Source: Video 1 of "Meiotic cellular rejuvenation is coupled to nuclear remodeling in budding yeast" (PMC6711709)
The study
The authors isolate old budding yeast cells (Saccharomyces cerevisiae, SK1 diploids), make them undergo meiosis and gamete (spore) formation by starvation, and use time-lapse fluorescence microscopy to follow what happens to material that builds up with age.

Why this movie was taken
It follows age-induced protein aggregates in one aged cell (seven generations old, otherwise wild type for this process; strain UB9724). Hsp104-eGFP, a tagged chaperone that marks protein aggregates, appears green; Htb1-mCherry, histone H2B, marks the chromosomes and shows the meiotic stage, and appears magenta. Single panel, no printed clock. Live images in this study were generally taken every 15 min for 15-18 h at 30°C and shown as maximum-intensity projections of a z-stack; the exact interval for this file is not stated with it. Playback is given as four frames per second, and the file appears to repeat images. Scale bar 2 µm.

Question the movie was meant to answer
Where is the Hsp104-marked material relative to the chromosomes as an aged cell goes through meiosis and gamete formation, and does this change over time?

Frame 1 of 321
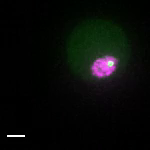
This aged diploid cell has yet to divide its chromosomes and carries one large focus of damaged protein beside or over its nucleus. Hsp104 is a disaggregase, a chaperone that binds misfolded protein and pulls it apart. It is spread through the cytoplasm, as the faint signal filling this roughly 7 µm cell shows, and it concentrates where aggregates persist. In budding mitosis, a mother normally keeps such aggregates and her daughter is born largely free of them. Meiosis offers no such mother-bud split: starvation drives one round of DNA replication and two nuclear divisions inside the same cell, then new membranes grow from the spindle poles and wrap four nuclei into spores. The experiment asks where the aggregate goes when all four products form within the old cell.

For now, Htb1 marks a single, undivided chromatin mass about 2.5 µm across, so the cell is before the first meiotic division. Its mottled texture would fit prophase chromosomes, but does not establish that stage. The Hsp104 focus, well under 1 µm wide, overlaps the chromatin near its edge. Because this is a projection, the aggregate could be inside the nucleus or, probably, resting against the envelope from the cytoplasm.

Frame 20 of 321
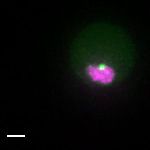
The aggregate stays with the nucleus while the nucleus turns and changes shape, as if the two were attached. The Hsp104 focus first lay over the chromatin. It now sits at the rim facing the cell interior, about half of it beyond the Htb1 signal, with the chromatin slightly dented on either side. This supports the earlier guess that the aggregate lies at the nuclear edge and only appeared to be inside in projection. A position inside the envelope but outside the chromatin, such as the histone-poor nucleolus, remains possible.

Htb1 still marks one mass, which went from oval to rounder to lobed, so neither meiotic division has begun. In meiotic prophase, actin cables are known to pull on telomeres through the envelope, moving chromosomes and distorting the nucleus. That is probably happening here, although rolling of the whole cell could also swing the aggregate into profile. The focus remains single and compact, with no sign of splitting or dissolving.

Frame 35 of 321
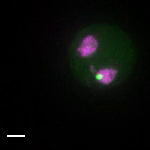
The cell has carried out its first meiotic division, and the aggregate has stayed whole, beside one of the two products. Htb1 now marks two similar masses about 4 µm apart, pulled from one mass between two successive images, as expected of a fast spindle-driven anaphase I that separates homologous chromosomes. The Hsp104 focus lies at the edge of one mass, while the other has no visible focus. The division therefore did not split the aggregate. Its place at the chromatin edge fits some link to the nucleus, but one image does not show that it has been assigned to this product.

Yeast meiosis is closed: in other work the envelope stays continuous through anaphase I, so these are probably two lobes of one nucleus. The faint Htb1 tail reaching about 1 µm from beside the aggregate toward the other lobe may be stretched nucleus holding loose histone, or late-separating chromatin such as ribosomal DNA. Just before division, the single mass also had a small side knob opposite the aggregate, of uncertain identity.

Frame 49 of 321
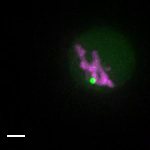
The cell has entered its second meiotic division, and the aggregate has shown that it is not fixed to one chromosome set. Before this division, the Hsp104 focus moved about 2 µm in one step from the mass it had accompanied and lay clear of both, oval and close to the other. Faint Htb1 signal still lay between the masses, so the focus may have moved along a shared, continuous envelope, although release into the cytoplasm is also possible.

Htb1 now marks stretched, joined strands instead of two compact masses, as expected of anaphase II, when two spindles separate sister chromatids. The strands overlap in projection, so four sets cannot yet be counted. The still single, now round focus touches the end of one strand, but probably travels with the envelope, not the chromatin. A faint Htb1 patch lies outside the strands on the opposite side, perhaps non-chromosomal histone.

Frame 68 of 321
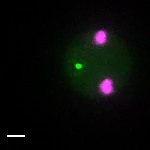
The cell has completed its second chromosome separation and left the aggregate behind. Htb1 strands first stretched into long, bent threads with chromatin gathered at their ends, two ends near one side of the cell and one bright end at the other, as expected of two roughly parallel anaphase II spindles. The threads then gave way to two bright, compact masses over 5 µm apart. Each mass is probably two chromosome sets overlapping in projection, though four cannot be counted.

The Hsp104 focus separated from the threads while they were still extended, and now lies near the cell edge, almost 4 µm from either mass, still single. So it was not drawn to the poles with the chromatin. Other work shows old nuclear material and envelope left outside the forming spore membranes at this stage; the faint Hsp104 haze around the focus could be such a remnant, but neither membrane is labelled, so exclusion from the spores is likely rather than shown.

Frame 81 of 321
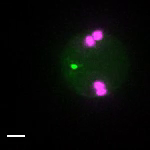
The cell now has four chromosome sets, and the aggregate lies well apart from all of them. The Htb1 mass at one side has resolved into two rounded bodies about 1.2 µm across, and the mass opposite has become clearly two-lobed. This confirms the earlier guess that each mass held two overlapping sets. The pairs became distinct in a single step between images, because the nuclei rounded up and shifted or because the cell rolled slightly. Their compact shape suggests that four daughter nuclei are forming, each probably being enclosed by its own spore membrane.

The Hsp104 focus remains single, near the cell edge and more than 3 µm from the nearest chromatin centre, so its separation in anaphase II has persisted. A faint Hsp104 tail, about 0.5 µm long, now points from it into the cell. This could be chaperone on discarded nuclear material or a small piece of aggregate. The focus shows no clear loss of signal, so the cell has set the damage aside without yet destroying it.

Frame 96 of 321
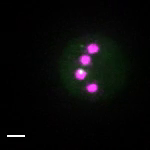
The four daughter nuclei have drawn closer together and rearranged, as expected while spores form and pack inside the old cell. Htb1 now marks four rounded bodies in a shallow arc, 1.5 to 2 µm apart, where two close pairs previously sat about 6 µm apart. Most of this happened in one step between images, so spore packing and a roll of the whole cell probably both contribute.

The aggregate no longer looks isolated: in that same step its Hsp104 focus went from almost 4 µm away to the edge of one nucleus, partly beyond it, and it then lay directly over the chromatin. In a projection, this could mean that it lies above or below that nucleus, still outside the spore. The change in relative position argues weakly against firm attachment, but capture by that spore cannot be excluded. A new faint Hsp104 spot near an end nucleus may be a small fragment; the main focus persists, so the damage has not been cleared.

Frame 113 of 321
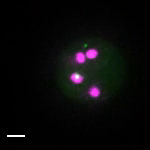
The four daughter nuclei keep shifting as spores probably take shape around them, and the aggregate keeps company with one of them. Two neighbouring Htb1 bodies have drawn together until they nearly touch, about 1.3 µm apart, while the gap to the nucleus overlapping the aggregate has widened to over 2 µm. Through these moves the main Hsp104 focus stays over that same nucleus, wandering only a few tenths of a micrometre across it. Chance overlap in projection is therefore less likely than I suggested: the aggregate may be held near this nucleus, perhaps just outside its spore membrane or enclosed within it.

The small Hsp104 spot persists and is brighter, about 1 µm from the nearest nucleus and close to the cell edge, so it is a real second body. It could be a fragment or another aggregate; no split was seen. A faint Htb1 haze beside the close pair may be histone left outside the daughter nuclei. Neither Hsp104 body has been cleared.

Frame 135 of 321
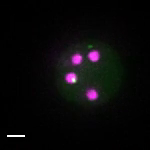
The four daughter nuclei have rounded up and spread apart, probably because the spores forming around them now take up more of the old cell. The pair that nearly touched has opened to almost 2 µm, and the nucleus overlapping the aggregate now lies about 3 µm from its neighbour on the other side.

The aggregate keeps company with that same nucleus but is not fixed to one point on it: the main Hsp104 focus swung about 0.5 µm, from one edge of the chromatin to the edge facing the cell interior, mostly in one step, and then stayed there. That fits an aggregate loosely held at the nuclear surface, or lying just outside the spore and seen over it; a roll of the cell could also contribute.

The small Hsp104 spot is elongated and somewhat dimmer, but still about 1 µm from the same nucleus. The Htb1 haze has nearly faded, so leftover histone may be dispersing or degrading, whereas both Hsp104 bodies remain.

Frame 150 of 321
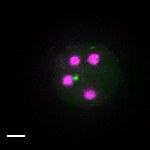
The aggregate is coming away from the nucleus it had accompanied, toward the middle of the cell. It moved in two steps: the Hsp104 focus first slid to the inner edge of the chromatin, about half beyond it, then cleared it, so their centres are now about 0.9 µm apart instead of 0.35 µm. The aggregate is therefore not embedded in that chromatin, and my idea that it was held at the nuclear surface is weaker; much of the earlier overlap was probably projection. It could now lie between forming spores, in leftover mother cytoplasm, or still inside that spore beside its nucleus. Without a spore membrane marker these cannot be separated, and a small roll of the cell could add to the shift.

The four daughter nuclei keep their arrangement with only modest shifts, so spore packing has probably largely settled. The small Hsp104 spot is thinner and dimmer, perhaps dissolving or leaving focus, while the main focus stays bright: most of the damage still has not been cleared.

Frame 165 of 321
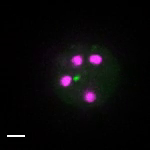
The gap between the aggregate and its former neighbour nucleus has opened further, this time mainly because the nucleus moved. The Hsp104 focus stayed almost still in the cell interior while the Htb1 body shifted about 0.2 µm outward, so their centres are now about 1.2 µm apart, with a clear strip between them. Two bodies moving independently argues further against attachment to the nucleus. It fits an aggregate left in mother cytoplasm between spores, but one loose inside that spore would look similar.

The nuclei facing this region have also moved slightly apart, probably as the spores enlarge or settle. The main focus is stretched into a short oval and perhaps slightly dimmer, which could be a turn of an irregular aggregate as easily as early loosening.

The small Hsp104 spot near the cell edge has given way, in the last step, to a faint, diffuse patch. That favours dispersal of this minor body, although it could have left the imaged depth. The main aggregate has not been cleared.

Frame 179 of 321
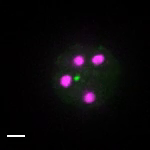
The system has almost paused: the aggregate and the four daughter nuclei hold their arrangement, with only one small change between successive images. The main Hsp104 focus remains about 1.2 µm from the centre of its former neighbour nucleus, with a clear strip between them, so the separation has stabilised instead of continuing to grow. The focus has gone from a short oval to a more compact, rounder body without obvious loss of signal. That weakens my suggestion of early loosening and favours a turn of an irregular aggregate.

The nuclei farther from the aggregate shift by up to about 0.3 µm, and the end nucleus near the faint Hsp104 patch tilts, probably as spores settle. That patch is smaller and lies farther along the cell edge, which still fits dispersal of the minor body, though not proof of it. Nothing here shows whether the main aggregate is inside or outside a spore, and it has not yet been cleared.

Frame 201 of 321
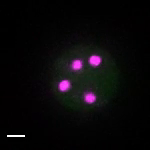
The cell has lost its main aggregate, abruptly: the compact, bright Hsp104 focus vanishes in one step between images and does not return, and the faint patch at the cell edge goes in the same step. The remaining Hsp104 signal outside the nuclei changes in that step too, from slightly granular and uneven to smooth across the cell, as if separate compartments had mixed. All four daughter nuclei keep compact, bright Htb1 signal, so the loss spares the chromatin.

Slow disaggregation would be expected to dim the focus gradually, which was not seen. In other work on yeast gametogenesis, the mother's vacuole ruptures late in spore formation, and what lies outside finished spores is digested (PMC10890087). In another cell of this study with the vacuole membrane marked, an Hsp104 focus fades over about three images and is gone when that membrane marker is lost; in a cell with spore membranes marked, an aggregate enclosed by a spore persists to the end. Vacuole rupture is therefore the likely cause here, and it favours an aggregate in mother cytoplasm over one loose inside a spore. Neither membrane is labelled in this cell. Movement out of the imaged depth is unlikely, because all four nuclei keep their places and both Hsp104 bodies vanish together.

Faint diffuse Hsp104 remains, about as strong beside the nuclei as in the nucleus-free part of the cell; whether it includes released chaperone is unclear. The nuclei shift by only about 0.5 µm, perhaps as the spores resettle.

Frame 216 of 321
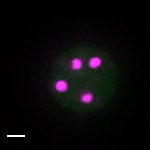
The four daughter nuclei persist without any aggregate, so the loss looks lasting. No compact Hsp104 focus returns over two further image updates, which makes a brief drift out of the imaged depth less likely and fits destruction of the aggregate. The movie still cannot show whether vacuolar proteases did this.

Htb1 stays bright and compact in all four nuclei, as expected if spore membranes and walls now protect them. Two neighbouring nuclei shift together by about 0.3 µm toward the cell edge while the other pair moves less, so the spores are probably settling against one another, though a slight roll of the cell could contribute.

The diffuse Hsp104-channel signal stays smooth and is now slightly brighter, by roughly a tenth since the aggregate vanished, and it is about equally strong beside the nuclei and away from them. It does not gather into new foci, so nothing suggests that the aggregate is re-forming. The rise could be chaperone or GFP released into a mixed mother cell, GFP shining more strongly as acidity changes, or a small change of focus.

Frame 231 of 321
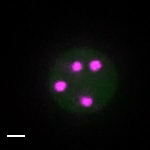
The four daughter nuclei are now almost at rest, and the damage they were separated from has not come back. Over two more image updates no compact Hsp104 focus forms in any nucleus or between them, so permanent destruction of the aggregate remains the best reading. If the aggregate had only dispersed into smaller misfolded pieces, these might have gathered again and recruited the chaperone into new foci; none is seen, although pieces too small to resolve could persist.

Htb1 stays compact and bright in all four nuclei. Three of them shift 0.3 to 0.4 µm in the same direction while the fourth barely moves and only changes its outline, so slight cell drift or roll probably explains most of this, with little active rearrangement. The spores are probably already in place, though their walls are unlabelled. The diffuse Hsp104-channel signal has kept rising slowly, to about a fifth above its level just after the aggregate vanished, and has become still more even across the cell. That fits contents continuing to mix in a mother cell that has lost its internal compartments, but the source of the signal is not shown.

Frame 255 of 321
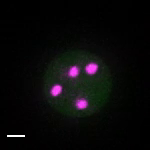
The cell has settled into a stable four-nucleus state, and the aggregate is still absent. All four nuclei and the cell outline shift together by about 0.6 to 0.7 µm, so most of this movement is drift of the whole cell. Spacing between nuclei changes by no more than about 0.35 µm, and their outlines tilt slightly, as expected if packed spores leave little room and the cell rolls a little.

Htb1 stays compact and bright in every nucleus through several more image updates, and no Hsp104 focus forms. If proteases from the vacuole did destroy the aggregate, the chromatin has stayed protected from them, probably by spore membranes and walls. The diffuse Hsp104-channel signal still fills a round outline about 7.5 µm across. In other work the mother remnant collapses around the spores to form the ascus; no such shrinkage is visible over this interval.

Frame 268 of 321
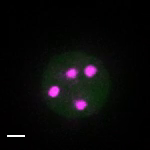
The four-nucleus state holds, and the aged cell still shows no sign of rebuilding its aggregate. In the single image update here, all four nuclei and the cell outline move the same way by up to about 0.3 µm, so this is again mostly drift of the whole cell. Distances between nuclei change by less than about 0.2 µm, smaller than in the last interval, but one update is too little to say whether the spores are locked together.

The chromatin is not rigid: one inner nucleus goes from upright to sideways oval, while its outer neighbour becomes rounder. The nuclei are probably turning within their spores, though a slight roll of the cell would look similar. Htb1 stays compact and bright, so no nucleus shows signs of breaking down. The diffuse Hsp104-channel signal still fills the same outline, so there is still no visible collapse of the mother remnant around the spores.

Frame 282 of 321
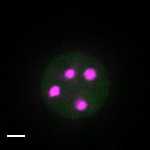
The four spore nuclei stay aggregate-free but can still move relative to one another, so the spores, or the nuclei inside them, are not locked in place. Over two image updates, two neighbouring nuclei move by about 0.25 and 0.4 µm in different directions, while the other two and the cell outline hardly shift. Whole-cell drift cannot explain this, and spacings between nuclei change by up to about 0.35 µm. Small adjustments between spores, nuclei moving within them, or a slight roll of the cell would all fit.

Htb1 stays bright and compact, with faint fringes beside two of the nuclei. These may be thinner chromatin or free histone in the surrounding nucleus, or out-of-focus signal; no chromatin breaks away. No Hsp104 focus re-forms, and the diffuse signal still fills the same outline, so the damage has not returned and the mother remnant shows no collapse.

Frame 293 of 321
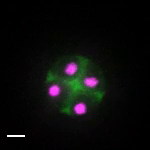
The mother remnant has now collapsed around its four spores, the shrinkage I had been looking for. In one step between images the outline contracts from about 7.5 to 6.5 µm, roughly a third of the volume if the cell is spherical, and then holds. Hsp104-channel signal brightens between the nuclei, more than threefold at the centre, as a central mass with arms reaching the cell edge. The four dim, rounded compartments around it, each with one Htb1 body, are almost certainly the spores, seen here for the first time.

Most of this signal therefore lies outside the spores, in mother residue squeezed into the gaps. The Htb1-mCherry channel hardly brightens there, and in another cell of this study, where Hsp104 carries mCherry instead, the residue brightens in that channel. The signal is therefore probably the tagged protein or its protease-resistant fluorescent part, concentrated by shrinkage or brightened by a change in acidity, although autofluorescence from dying mother or spore walls could add to it. It is too diffuse to be the old aggregate re-formed; a tiny central speck does not last.

Nuclei shift by up to 0.85 µm and one becomes oval, but Htb1 stays compact, so spore chromatin survives. The aggregate was lost 14 images before this step, so mother breakdown proceeds in stages. This fits vacuole rupture first and compaction of the ascus later (PMC10890087); other cells of this study show a similar delay.

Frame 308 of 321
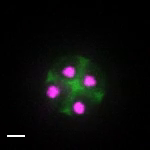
The four spores now hold still while their nuclei move inside them, which settles a question left open earlier. The mother residue between the spores keeps its star-shaped centre and four arms ending at the cell edge almost unchanged, so neither the spores nor the whole cell has moved or rolled appreciably. Against that fixed frame, one nucleus shifts about 0.4 µm over two image updates and its neighbour goes from oval to rounder, while the other two shift less than 0.2 µm. The similar small movements seen before the collapse were therefore probably also, at least partly, nuclei moving within spores. What drives them is not shown; thermal jostling or cytoskeletal pulling are both possible.

The mother remnant shrinks no further, and its signal neither fades nor gathers into a focus, so collapse was one fast step followed by a stable state. The spore interiors remain dim in the Hsp104 channel, with no visible aggregate, and Htb1 stays compact. This fits damage left outside the spores and eliminated, although small misfolded pieces would not be resolved.

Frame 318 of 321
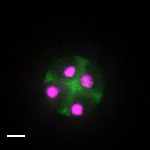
The spores keep their arrangement while one nucleus loosens or turns within its compartment. In the single image update here, the mother residue and most of the cell outline shift together by about 0.2 µm, which is drift, and nuclei move only 0.1 to 0.25 µm relative to it. One of the inner nuclei, however, becomes larger, more oval and mottled, with weaker Htb1 signal, while the other three stay compact and bright. Its chromatin may be spreading slightly, or the nucleus may be tilting or partly leaving focus; one image cannot tell, and nothing suggests fragmentation.

A small bright speck appears in one outer arm of the mother residue, outside the spores. An earlier speck did not last, so this is not evidence that the aggregate has re-formed. The spore interiors remain dim in the Hsp104 channel. The aggregate thus began beside the undivided nucleus, separated from the chromosomes in anaphase II, and vanished before the mother collapsed, probably digested outside the spores.

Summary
Starvation makes this aged yeast cell turn one diploid nucleus into four haploid spores. Old damage must therefore be sorted within one cell, without a mother-bud split. Times are frame numbers, because no clock is shown; each of about 43 real images is repeated for seven or eight frames.

At frame 1, Hsp104 marked one aggregate beside undivided chromatin. The first division had occurred by frame 35, with the aggregate whole beside one chromatin mass. It then moved clear of both masses and touched a strand during the second division (49). It was apart from the chromosomes by 68, and four sets were resolved by 81.

The aggregate overlapped one daughter nucleus from about 83 to the early 140s, then separated (150-179). Its focus vanished in one step at 180, and in that step the remaining Hsp104 signal became smooth across the cell, then slowly rose by about a fifth. Htb1 stayed compact in all four nuclei. The mother collapsed at 285, 14 images later, and its residue outlined four dim spores through 318. Vacuole rupture, known from other work (PMC10890087), probably removed the aggregate, but no vacuole or spore membrane is labelled here.

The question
Yes, the relationship changes. The aggregate starts at the edge of the undivided chromatin (1, 20), lies beside one mass after meiosis I (35), and parts from the chromosomes during meiosis II (68, 81). It later overlaps one nucleus in projection (83 to early 140s), then lies apart from all four (150-179), and is gone from 180 without returning as a comparable focus.

The movie answers clearly for separation in meiosis II and later loss of the focus. It answers only partly for where the aggregate lay relative to nuclear envelope and spores: the images are projections, neither membrane is marked, and spores become visible only after collapse. Exclusion from spores, then destruction, is likely, not proven. Other cells of the study support it: an aggregate outside the spores disappears, one inside a spore persists. This is one cell.

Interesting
1. The aggregate vanished, and the remaining Hsp104 signal evened out, in one step at 180, 14 images before the mother collapsed. Breakdown proceeds in stages, probably vacuole rupture first and compaction later; two other cells of the study show a similar delay. Confidence: high for the order, moderate for the cause. Test: image a vacuolar membrane marker and Hsp104 together through to collapse, and repeat without the protease Pep4.

2. The aggregate left its first chromatin mass between the divisions (35-49). It may slide along a continuous envelope or detach from it. Confidence: moderate for the change of place, low for the route. Test: image envelope and nuclear pore markers with Hsp104 in full z-stacks at short intervals.

3. Signal in the Hsp104 channel brightened more than threefold between the spores at collapse (285) and persisted to 318, although the aggregate was gone. The histone channel hardly brightened there, and residue in a cell with Hsp104-mCherry brightened in the mCherry channel, so tagged protein or its protease-resistant fluorescent part is more likely than autofluorescence. Confidence: high for the brightening, moderate for the tag as its source, low for concentration against acidity. Test: film untagged cells, add a pH-insensitive tag, and check for free GFP by immunoblot.

